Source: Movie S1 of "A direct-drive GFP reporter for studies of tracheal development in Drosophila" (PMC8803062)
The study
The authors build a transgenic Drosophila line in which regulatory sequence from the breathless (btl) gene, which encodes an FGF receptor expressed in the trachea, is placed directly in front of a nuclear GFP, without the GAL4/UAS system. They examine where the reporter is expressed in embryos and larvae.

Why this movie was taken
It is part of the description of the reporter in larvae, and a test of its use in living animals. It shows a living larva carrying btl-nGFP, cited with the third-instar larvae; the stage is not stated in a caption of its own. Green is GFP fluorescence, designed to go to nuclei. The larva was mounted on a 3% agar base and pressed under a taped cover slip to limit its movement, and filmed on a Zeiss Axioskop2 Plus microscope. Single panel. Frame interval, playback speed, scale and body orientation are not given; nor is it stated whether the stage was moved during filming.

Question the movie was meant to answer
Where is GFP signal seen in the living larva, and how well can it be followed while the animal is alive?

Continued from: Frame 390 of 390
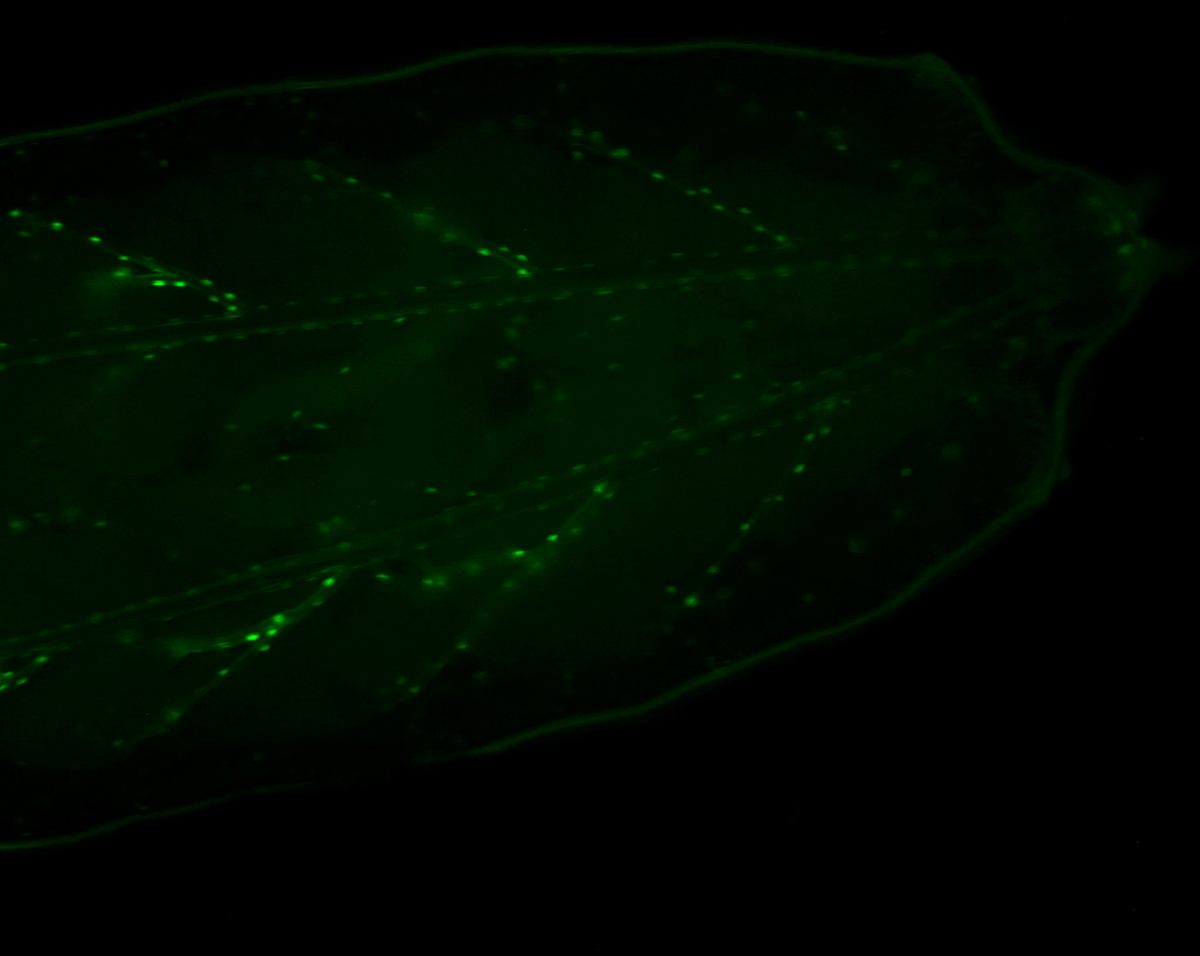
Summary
The larva's tracheal tubes are flexible epithelia tied to moving tissues. Two trunks carry air lengthwise, and lateral branches link them to body wall and probably viscera. btl-nGFP marks their nuclei, reporting promoter activity plus GFP persistence.

Three headward body-wall waves swung the branches (1–30, about 116–148, 354–380), with nuclear order kept. Before the second and third, the tail contracted and the trunks slid headward past the body wall (42–90, 302–340). As stage or mount movement brought the front end into view (148–181), compact nuclear groups, probably tracheoblasts, lay in two neighbouring segments, and a transverse tube, probably the cerebral anastomosis, joined the trunks. That tube bowed and recoiled twice (179–185, 216–220), then bowed a third time and was still bowed when it left view (222–228). The front end swung out of one bend (187–197), then into another toward one flank (197–218), probably through one-sided muscle shortening. After travel to the tail (220–264), the tail rested, contracted and sprang back (346–366) as the last wave ran headward, and the tissue settled by 390. No growth or cell rearrangement was visible.

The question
The movie answers this partly. GFP is clear in nuclei of trunks and lateral branches (frames 1, 282, 390), in compact groups that are probably tracheoblasts (99–220), in the transverse tube, and in a bright head-end band with flank clusters (181–220). Some signal lies in tissues I cannot identify, including a patch at the tail tip; cuticle glow is probably autofluorescence. Without a second marker or control larva, tracheal specificity is not shown.

At rest, single superficial nuclei can be followed (205, 282, 390). Fast travel streaks them (216–220), and deeper nuclei fade with focus. Following branches and groups through body movement works; following every nucleus throughout does not.

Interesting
1. The trunks slide headward past the body wall before a wave, twice (42–90, 302–340), and slip back as the tail re-extends (346–366) and the body wall follows. Gut and trunks may move as a piston ahead of the wave, with forked branches taking up the strain. In other work, crawling has such a pistoning phase of tail contraction and head extension (PMC10409504). I am fairly confident of the slide, less of the gut's part; pressing may exaggerate it. Test: label gut, muscle and trachea together in freely crawling larvae.

2. The transverse tube bows headward repeatedly while its trunk junctions bow less, and it straightens during the sideways swing (197–212). Pharynx or brain movement probably pulls it through attached tracheae. The bowing is clear; the cause is uncertain. Test: image pharyngeal muscle and tube together, then silence the muscle's motor neurons.

3. Signal occurs in places that may not be trachea: a dense nuclear band at the neck, which seemed to open and close like folded epidermis, and an ordered patch of rounded nuclei near one flank (181, 205). This could mean reporter activity in epidermis, gland or fat body, or position effects of the insertion. Confidence in identity is low. Test: tissue markers, btl transcript staining and independent insertions.

